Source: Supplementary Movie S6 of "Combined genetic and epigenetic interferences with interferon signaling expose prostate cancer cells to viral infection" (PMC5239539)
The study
The authors use LNCaP cells, a human prostate cancer line, to ask how epigenetic modifiers (drugs that inhibit DNA methylation or histone deacetylation) and interferon alpha bear on viral infection.

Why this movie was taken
It is one of eight live recordings made under identical imaging settings, each with a different treatment. If it is S6, cells were pre-treated for 24 h with 5-aza-2′-deoxycytidine (20 µM), with interferon alpha (200 U/ml) added 4 h before infection; if S7, with trichostatin A (0.1 µM) alone. Treatment continued during infection with hMPV-GFP, a human metapneumovirus carrying a GFP gene (0.5 infectious units per cell), which is not lytic in these conditions. Single panel: grey is transmitted light (phase contrast), showing the cells; green is GFP, made in infected cells. Stated interval 10 min; printed clock 00:00:00 to 24:40:00 (h:min:s). Scale bar 100 µm.

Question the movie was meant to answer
Under this treatment, does GFP appear in the cells after infection, when, and in how many?

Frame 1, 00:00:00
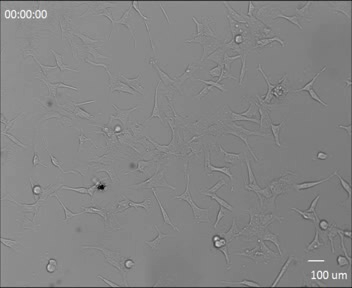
These are LNCaP prostate cancer cells exposed to hMPV-GFP, and the question is whether treatment leaves them able to support viral gene expression. hMPV normally enters by membrane fusion, and its own polymerase then transcribes the negative-strand RNA genome in the cytoplasm. GFP therefore reports viral transcription and translation, not mere attachment, and should lag behind entry by hours.

Opposing this, interferon alpha normally signals through JAK1 and TYK2 to STATs, switching on antiviral genes. In other work, LNCaP cells were interferon-insensitive because both JAK1 copies carry inactivating mutations and because JAK1 and many interferon-stimulated genes are silenced (PMC5797546). If this is S6, the demethylating drug can lift the silencing but not the mutations, so any gain in defence may come from the antiviral genes themselves; if it is S7, histone deacetylase inhibition alone is being tested.

At clock zero no cell shows detectable GFP, so viral protein production has not reached visible levels. Most cells are attached and sparse, either spindle-shaped or extending several thin processes, with some very flat cells between them, so adhesion and cytoskeleton are largely intact after drug exposure. A minority are round and refractile, which could mean mitosis, loose attachment or death. Toward the upper right, one clumped, granular body lies against a spread cell and could be a dying cell or a living cell full of granules. On the left, a near-black granular cluster sits at the end of a spindle; present before viral GFP could form, it is probably pigment or debris.

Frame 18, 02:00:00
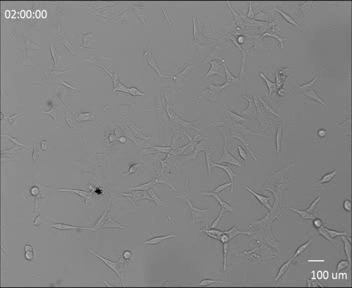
Viral gene expression has not become visible by two hours: no cell shows detectable GFP. That is expected even in permissive cells, because hMPV must enter, transcribe its genome and accumulate mature fluorescent protein, so this interval says nothing yet about the treatment.

The cells remain motile, extending and retracting processes, which probably reflects actin protrusion and adhesion turnover; treatment and early exposure to virus have not stopped this. Rounding is reversible in some of them: a cluster of round bodies near the lower edge persists through about 50 min, then largely gives way by 01:10 to spread cells around one remaining round cell. Daughters re-spreading after mitosis or loosely attached cells settling could both explain it. Conversely, an angular cell on the right elongates, then rounds by 00:30 and stays round without dividing, so mitotic entry and detachment both remain possible. The granular body toward the upper right stretches out beside its spread neighbour, with a rounded bead at its lower end; active elongation fits a living, granule-filled cell at least as well as remains being pulled along. The near-black cluster on the left stays compact at the end of its spindle.

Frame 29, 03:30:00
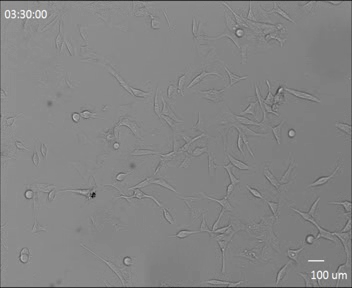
Viral gene expression is still below detection at 3.5 hours: no cell shows GFP. Early transcription and antiviral restriction would still look alike at this stage.

The cells keep remodelling their adhesions. Below the centre, a spindle cell sends a long process to a neighbouring group, holds contact from about 02:30 and advances its body toward it. Nearby, another cell moves out of a group, trailing a thin strand. Protrusion, adhesion and rear contraction therefore all still work, probably through actomyosin.

The round cell on the right did not stay round: it elongates around 02:20, shifts toward the centre and rounds again by 03:00 without dividing, which favours weak adhesion over mitosis. The round cell in the lower cluster also flattens, while a left-hand cell newly rounds by 03:30, for mitosis or loosening. The granular body toward the upper right draws out to a point, then compacts by 03:50 at the latest visible stage of its contraction, so it is probably a living, granule-filled cell rather than remains.

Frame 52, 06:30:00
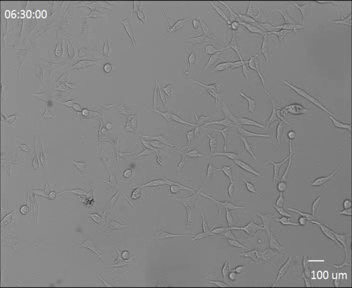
Viral gene expression remains below detection at 6.5 hours, with no cell showing GFP. This still fits either slow accumulation of viral products or antiviral restriction, so it cannot yet be credited to the treatment.

The cells keep moving, but some let go of the substrate. In the upper left, a cell sitting at the end of a long spindle spreads at about 04:30 to 04:40, then rounds up by 05:00. The spindle behind it moves away by about 06:10, leaving the round cell free and undivided, so these are two cells, and adhesion loss with actomyosin contraction is likely, although a prolonged mitosis remains possible. The round cell on the right has stayed undivided since 03:30, strengthening the case against normal mitosis. Below it, a spread cell rounds up by 06:10 at the base of a thin, forked neighbour, and it is this neighbour that sends a process up to reach the first round cell by about 06:20.

The near-black cluster on the left loosens from about 03:40, scatters over the end of its spindle and partly regathers by 06:10, as granules carried in or on a moving cell would. The textured cell toward the upper right ruffles and then stretches out, so it is alive. Population-wide death is not evident.

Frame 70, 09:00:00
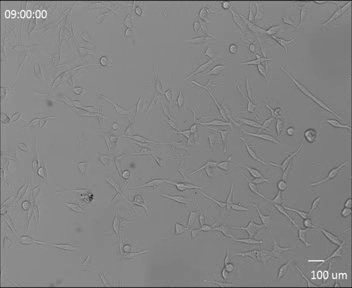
Viral gene expression is still below detection at nine hours: no cell shows GFP. In three of five companion recordings taken at identical settings, a first positive cell is already visible by about this time, so expression here is beginning to look late, though one cell per field is too few to credit the treatment.

What changes is adhesion. A large textured cell on the right, joined to a neighbour at 06:30, loses that contact by 07:40, narrows to a spindle, and is round by 08:30. Going through a spindle shape with processes suggests an attached cell releasing its adhesions and contracting; entry into mitosis or early death would also round it. Just beside it, the long-rounded cell comes free of the process that reached it by 07:40 and still has not divided, further weakening the mitosis reading.

Rounding does not stop movement. A round cell on the left leaves the process of the spindle that carries the dark granules after about 07:20 and settles against a spindle cell by 09:00, so it probably retains some adhesion and contractility. Most cells remain spread.

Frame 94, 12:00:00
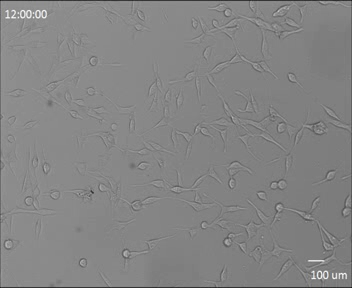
Viral gene expression is still below detection at 12 hours, with no cell showing GFP. Each of five companion recordings at the same settings already has between one and twelve positive cells per field by this time, so the lag here is long rather than ordinary, which fits restriction; a single field cannot exclude chance.

Adhesion changes in both directions. The large textured cell on the right stays round until about 10:30, deforms by 11:00, and by 12:00 has spread again beside its neighbours, undivided. That argues against early death or normal mitosis and for temporary adhesion loss with contraction. Conversely, two linked spindle cells at lower left part by 10:20 and round up separately, the right one by 11:00 and the left by 11:40.

The very long spindle at upper right resolves by 10:00 into two cells that move apart, either aligned neighbours or daughters separating late. The paired round cells right of centre need not be a division: an angular neighbour approaches from about 09:20 and draws up against the round cell by 10:20.

The dark granules now cap one end of a spindle, so they probably lie in or on a living cell.

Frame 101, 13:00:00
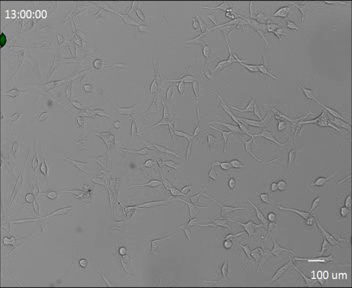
The first visible viral gene expression appears: between 12:00 and 12:20 one cell at the left edge shows GFP and stays positive through 13:00. At least one cell has therefore supported hMPV transcription and translation, so any block is not absolute. Its start cannot be timed, because it sits at the field boundary and may have crawled in already expressing; sudden crossing of a display threshold would look similar. Every other cell remains negative, so detectable expression is rare.

One round cell in the upper right breaks into refractile blebs from about 12:30, in a cell with no visible GFP. Apoptosis is likely, from drug stress or ordinary turnover, but reversible blebbing is possible. The lower-left cell that rounded by 11:40 stays round until 12:40 and by 13:00 is pinched into two equal lobes. An hour of rounding followed by a symmetric waist within 20 min fits mitosis and cytokinesis better than adhesion loss, so at least one cell is probably dividing under treatment. The large textured cell on the right spreads further between its neighbours, confirming its recovery.

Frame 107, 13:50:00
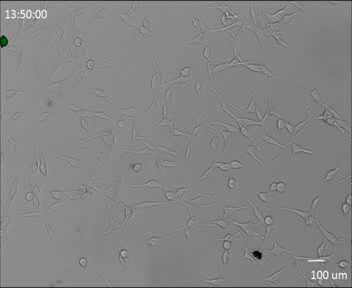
A second cell has probably begun visible viral gene expression. In the lower right, a rounded, textured cell beside a spread neighbour is still clear at 13:00, gains dark interior patches by 13:20, and is almost wholly opaque by 13:40. That is faster and darker than condensation or granule build-up usually looks in phase contrast, and the GFP-positive cell also has a near-black rim, so GFP just passing the display threshold is the likelier reading; brightening would confirm it, while a dying, autofluorescent cell remains possible.

The first GFP-positive cell moves slightly into view, supporting entry while already expressing. All other cells remain negative.

The two-lobed cell at lower left resolves by 13:10 to 13:20 into two bodies, one round and one flattening with a process, before both drift to the field edge. Daughters re-spreading at different rates after cytokinesis is the likeliest reading, though their full separation is not seen. Motility persists: a spindle right of centre touches the group above by 13:10, then repolarises and extends a process away from it.

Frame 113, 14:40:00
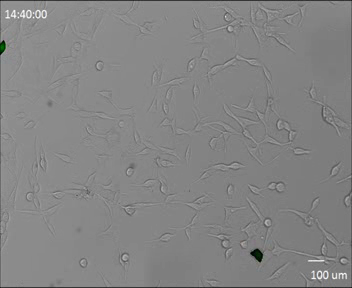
The second cell is now confirmed as expressing viral genes: the opaque cell at lower right becomes faintly GFP-positive by 14:20 and a little brighter by 14:40, as expected if reporter protein keeps accumulating past the display threshold. It also spreads from a rounded to an angular, pointed shape, which argues against a dying, autofluorescent cell and fits the non-lytic infection. Because this cell stayed in the field throughout, it gives the first usable onset, about 13 to 14 hours. It remains dimmer than the first positive cell, which slides partly back out of the field. Only these two cells are positive, so expression is rare but not abolished.

GFP-negative cells keep changing adhesion. In the upper-right group one cell rounds up by 14:00, for mitosis or detachment. Just above it, the refractile blebs are replaced by a smooth round cell by 14:20; either the blebbing cell recovered or a neighbour rounded over its remains, so its death is uncertain. Nearby, the end cell of a curved chain extends toward the cluster below and appears to reach it by 14:40.

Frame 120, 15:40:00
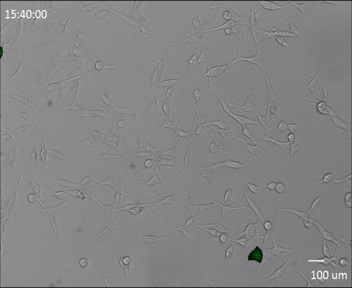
Viral protein keeps building up in the one infected cell that stays in view. The lower-right GFP-positive cell brightens steadily, with its interior rising clear of its dark rim, so synthesis is outpacing GFP loss. It also spreads broader and stays attached, about two hours after onset, in keeping with non-lytic infection. The first positive cell slides almost out of the field. No third cell becomes positive, and neighbours close to the lower-right cell remain negative. They may be restricting virus, or simply never received a productive dose; any spread from this cell would need more hours to show.

Negative cells remain contractile. A spindle in the right-centre cluster extends a process to the left end of the curved chain by 15:10. Beside the infected cell, a spread neighbour loses its long rightward process between 15:20 and 15:40, a fast change that suggests the far adhesion gave way and the process recoiled. The large textured cell on the right rounds again by 15:40, so its earlier recovery was temporary. The two cells that rounded at upper right remain undivided.

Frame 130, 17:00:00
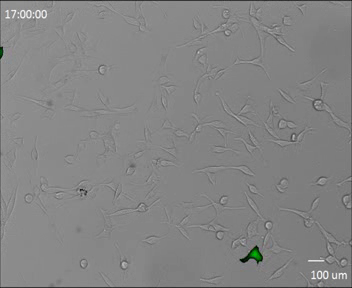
Viral protein is still accumulating in the lower-right infected cell, which remains able to move about three hours after onset. Its GFP brightens steadily; its lower margin hollows by 15:50, then a process pushes out from one corner by 16:40 and is longer at 17:00. Actin-driven protrusion and adhesion therefore still work, in keeping with non-lytic infection. The process looks dim probably because thin cytoplasm holds less GFP. The edge cell remains barely in view, and no third cell is positive, so neighbouring cells show no productive spread yet.

Among GFP-negative cells, the paired round cells right of centre were tethered: a thin strand links one to a nearby spindle until about 16:30, then disappears, and the cell swings beneath its partner by 16:40, as if tension had been released. A teardrop-shaped cell farther right spreads into a spindle. In the right-centre cluster, a small refractile cell narrows and becomes dark-rimmed from about 16:30, possibly early death, though no blebs are visible.

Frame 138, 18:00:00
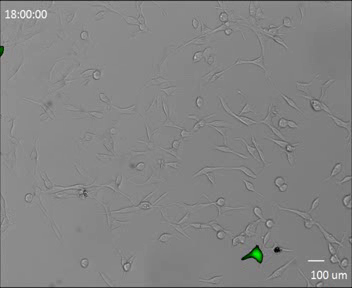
A third cell probably starts visible viral gene expression. The spread cell just beside the lower-right infected cell, clear until 17:20, develops faint dark specks by 17:40 and a dense dark centre by 18:00, the same sequence that preceded confirmed GFP in its neighbour. Brightening is still needed, as pigmented or dying material could look similar, but the cell keeps its processes. Its onset comes about four hours after its neighbour's. Local spread is possible, but that gap is short for a full new cycle, so a slower infection from the original inoculum fits at least as well.

The established infected cell brightens further and broadens its lower process, staying attached.

Among GFP-negative cells, a spindle above it pulls in its upper end by 17:40, becoming teardrop-shaped. The dark-rimmed small cell in the right-centre cluster does not fragment, weakening the death reading; a neighbour seems to round against it by 17:20, then re-spreads, although division could also produce that pair. The large textured cell elongates again.

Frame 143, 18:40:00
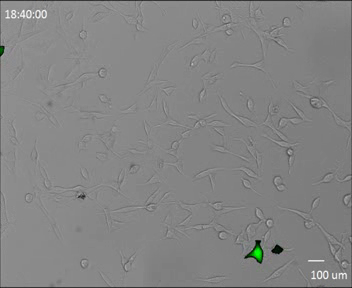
Viral gene expression probably strengthens in the third cell: its dark centre fills the cell body by 18:20 and by 18:40 has widened to an angular patch. GFP is probably passing the display threshold first where cytoplasm is thickest, since the thin right-hand process still looks clear. Distinct brightening is still lacking, but growth from centre to edge fits reporter accumulation better than a fixed pigment granule.

The established infected cell stays bright and polarises toward the GFP-negative group above. It pushes out a narrow process with a broadened tip by 18:40 while its left corner pulls in slightly, so coordinated protrusion and retraction persist more than four hours after onset. That process reaches toward those neighbours, but none becomes positive.

Among negative cells, the rounded cells in the upper-centre group flatten into angular shapes, and a spindle at far right rounds by 18:20, then extends a process leftward by 18:40, again reversible adhesion loss without death. The granular body at lower left looks denser, too ambiguous to count as expression.

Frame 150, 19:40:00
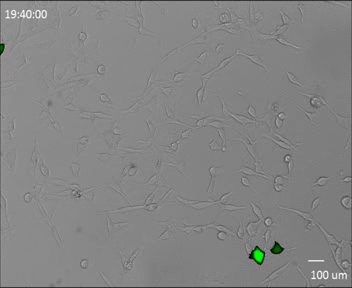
The third cell is now confirmed as expressing viral genes. Beside the established infected cell, its near-black body turns faintly but uniformly GFP-positive by 19:00 and clearly brighter by 19:40, so reporter is accumulating about two hours after the first dark specks. It keeps its right-hand process and pushes up a pointed corner, so it remains attached. The dark granular body at lower left instead breaks up into separate granules, weakening any reading of it as expression.

The established infected cell stays bright but pulls in its upper process and left corner by 19:00, becoming a spindle, then shortens to a compact diamond. Contraction probably concentrates its GFP too, so brightness need not mean faster synthesis. It has not blebbed or lost signal, as lysis would predict.

Two GFP-negative cells bleb. A round cell on the lower-right chain turns lumpy by 19:10 and stays shrunken and granular, probably apoptosis without visible viral expression. One at lower left becomes a cluster of refractile blebs by 19:20, but these are already less distinct at 19:40, so reversible blebbing is as likely as death.

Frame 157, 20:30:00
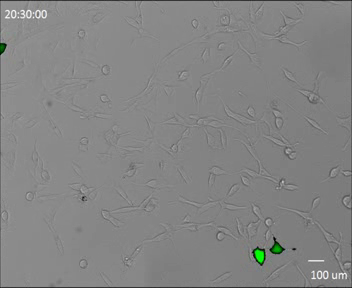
Viral protein keeps accumulating in the third infected cell, and GFP is filling its outlying cytoplasm. Its body brightens, a narrow process grows from its upper corner by 20:20, and a dark spot appears at the far end of its right-hand process. That spot is probably the thicker tip crossing the display threshold while the thin shaft stays below it, not a separate infected cell. In airway cells, other work found that hMPV can spread along actin-based extensions. The new process points toward a GFP-negative spindle, but no transfer is visible and no fourth cell is positive. The established infected cell stays bright and pulls in its left corner without lysing.

Among GFP-negative cells, one of a round pair right of centre breaks into small refractile lobes between 20:00 and 20:20, probably apoptotic blebbing, though blebbing during re-spreading is possible; the other apparently spreads into a spindle. Just above, a spindle rounds against its round neighbour. The large textured cell flattens again, extending several processes.

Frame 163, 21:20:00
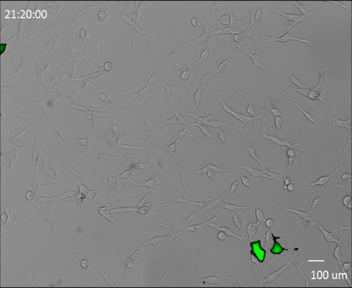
Viral gene expression may be starting in a fourth cell. At the lower edge, a GFP-negative spindle's left end gains a near-black speck by 21:00, which is larger by 21:20. GFP just passing the display threshold would look like this, but here the darkness starts at one tip rather than in the thick cell body, so adherent debris remains possible until it brightens.

The third infected cell fills further: dark specks appear along its right-hand shaft from 21:00, supporting the view that the distant spot is its own tip. Its upper process bends and branches sideways by 21:20, without visible transfer to the negative spindle beside it. The established cell pushes out an upper lobe by 20:40 and widens it, still motile more than seven hours after onset.

Among negative cells, the blebbed cell stays lobed, favouring apoptosis over re-spreading, and its spindle neighbour rounds by 21:20. Just above, one of the two round cells extends downward again, undivided. Two upper-right spindles appear to meet through long processes.

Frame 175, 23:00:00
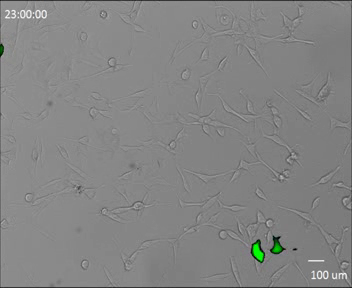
Viral gene expression stays confined to the same three positive cells, and the suspected fourth does not hold up: the dark speck at the lower edge is gone by 21:40 and no GFP follows, so debris or a brief threshold crossing is likelier than infection.

The established infected cell still remodels about nine hours after onset. It pushes out a dim lower-left process, clearest around 21:50 to 22:00, pulls it back by 22:40, then narrows to a pointed shape, still bright and unlysed. The third cell's upper process broadens at its base and becomes faintly GFP-positive by 23:00, so reporter-bearing cytoplasm is probably filling it. Its right-hand shaft drops below display again, although the tip spot persists.

A small negative spindle moves down beside the infected pair without switching on GFP, so proximity has not led to visible spread. A round cell at upper left turns granular from 21:40 and by 23:00 has shrunk to a smaller, dark-rimmed body, probably early apoptosis. Another at right becomes lumpy and refractile, which could be apoptosis or reversible blebbing; neither shows viral expression. The two upper-right spindles separate.

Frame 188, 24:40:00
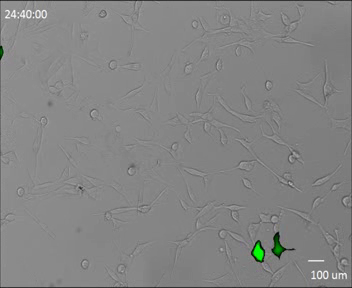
Viral expression ends the recording confined to three cells among roughly a hundred or more, with no visible spread to touching or nearby neighbours. Five companion recordings at identical settings end with about 16 to nearly 100 positive cells per field, so expression is clearly rarest here. By file order this is S6, and the recordings before it and at S2 (demethylating drug alone, about 16; interferon alone, nearly 100) then suggest that the two treatments restrict the virus together. This is one field per treatment, and GFP does not show which step is blocked.

The third infected cell remodels most. Its upper process lengthens, a new lower one grows from about 24:20, and the right-hand shaft becomes continuous with its tip, confirming that the distant spot was its own cytoplasm. Its GFP dims as it stretches, but its area grows and the summed signal falls by less than a tenth, so thinning explains most of it. The established infected cell shortens to a compact diamond, unlysed nearly eleven hours after onset; its display is saturated, so its synthesis rate cannot be read.

Among GFP-negative cells, a right-hand spindle apparently retracts into one end and is round by 23:40. A lumpy refractile cell right of centre becomes smooth and round by 24:20, so blebbing was reversible in that cell.

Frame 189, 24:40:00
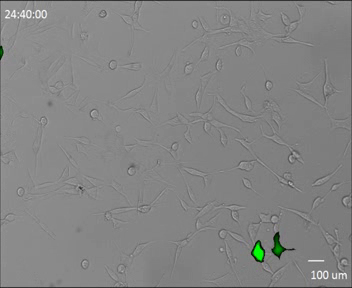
The system did not visibly change: the clock still reads 24:40:00 and every cell keeps its position and shape, so no biological time has passed. The slightly crisper thin processes are compression, not new protrusion.

This end state therefore stands as the answer for this treatment. Viral gene expression is late and rare, with three GFP-positive cells, one of them at the field edge and only two with an onset that could be timed, at about 13 to 14 and about 18 hours. The third infected cell's upper process ends against a small GFP-negative cell, and negative neighbours also lie against the established infected cell. Contact has thus not produced visible infection, although a cell infected in the last few hours could still be below detection. Companion recordings at the same settings end with at least five times as many positive cells per field, so the virus stock and imaging can reveal infection and the scarcity here probably reflects the treatment, within the limits of one field.

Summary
HMPV-GFP has to enter an LNCaP cell and express its RNA genome before GFP can accumulate, while interferon-induced genes, where the pathway works, oppose it. No cell showed GFP through 12:00. One cell at the left edge was positive by 12:20, possibly crawling in already expressing. A lower-right cell went opaque at 13:20-13:40 and was faintly positive by 14:20. Its neighbour darkened from 17:40-18:00 and was positive by 19:00. Reporter built up in both; the earlier one was still bright and unlysed at 24:40, while the later one dimmed as it stretched, mostly by thinning, since its summed signal barely fell. Both kept extending and retracting processes, so cytoskeleton and adhesion still worked during viral expression.

GFP-negative cells also migrated, made and broke contacts, and repeatedly rounded and re-spread, probably through adhesion turnover and actomyosin contraction. One at lower left probably divided around 13:00. A few blebbed, some probably by apoptosis and some reversibly, and the population stayed largely attached.

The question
Yes, GFP appears, but late and in very few cells: three among roughly a hundred or more. None is visible at 00:00 or 12:00, two are at 15:40, and three at 20:30 and 24:40. Only two onsets can be timed, about 13-14 h and 18 h. Dim or recent infections could be missed. Five companion recordings at identical settings show their first positive cell at about 9 to 10.5 h and end with about 16 to nearly 100 positive cells per field, so this treatment has the latest and rarest expression of the six. The eight movie files match S1 to S8 in order, which favours S6. Then interferon alone ends with nearly 100, the demethylating drug alone with about 16, and the two together with three, as expected if they restrict the virus jointly. LNCaP cells carry inactivating JAK1 mutations as well as silencing (PMC5797546), so whether JAK1 signalling itself is restored cannot be assumed. One field per treatment, at differing cell densities and in one case a different magnification, limits the comparison; replicate fields and antiviral-gene measurements are needed.

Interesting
1. The two timed infected cells are neighbours, with onsets about four hours apart. They could share a permissive state, perhaps as sisters, or reflect short-range transfer. Chance is possible with so few cells; confidence is low. Track lineage from before infection, stain JAK1 and interferon-induced proteins, and block late entry with neutralising antibody or a fusion inhibitor; direct spread can resist antibody in airway cells (PMC5040343), so include an actin inhibitor.

2. Some negative cells round for hours and re-spread undivided; the large textured cell on the right does so repeatedly. The reversibility is well supported; weak adhesion or drug-altered contractility is a guess. Compare drug-treated, uninfected cells using actin, adhesion and nuclear reporters, with and without ROCK inhibition.

3. Blebbing and apparent deaths occur in GFP-negative cells, while the two infected cells that stay in view survive. This could be drug toxicity, ordinary turnover, or abortive infection; confidence is low, because at least two blebbed cells became smooth again. Image a caspase reporter with viral RNA staining, including mock-infected controls.

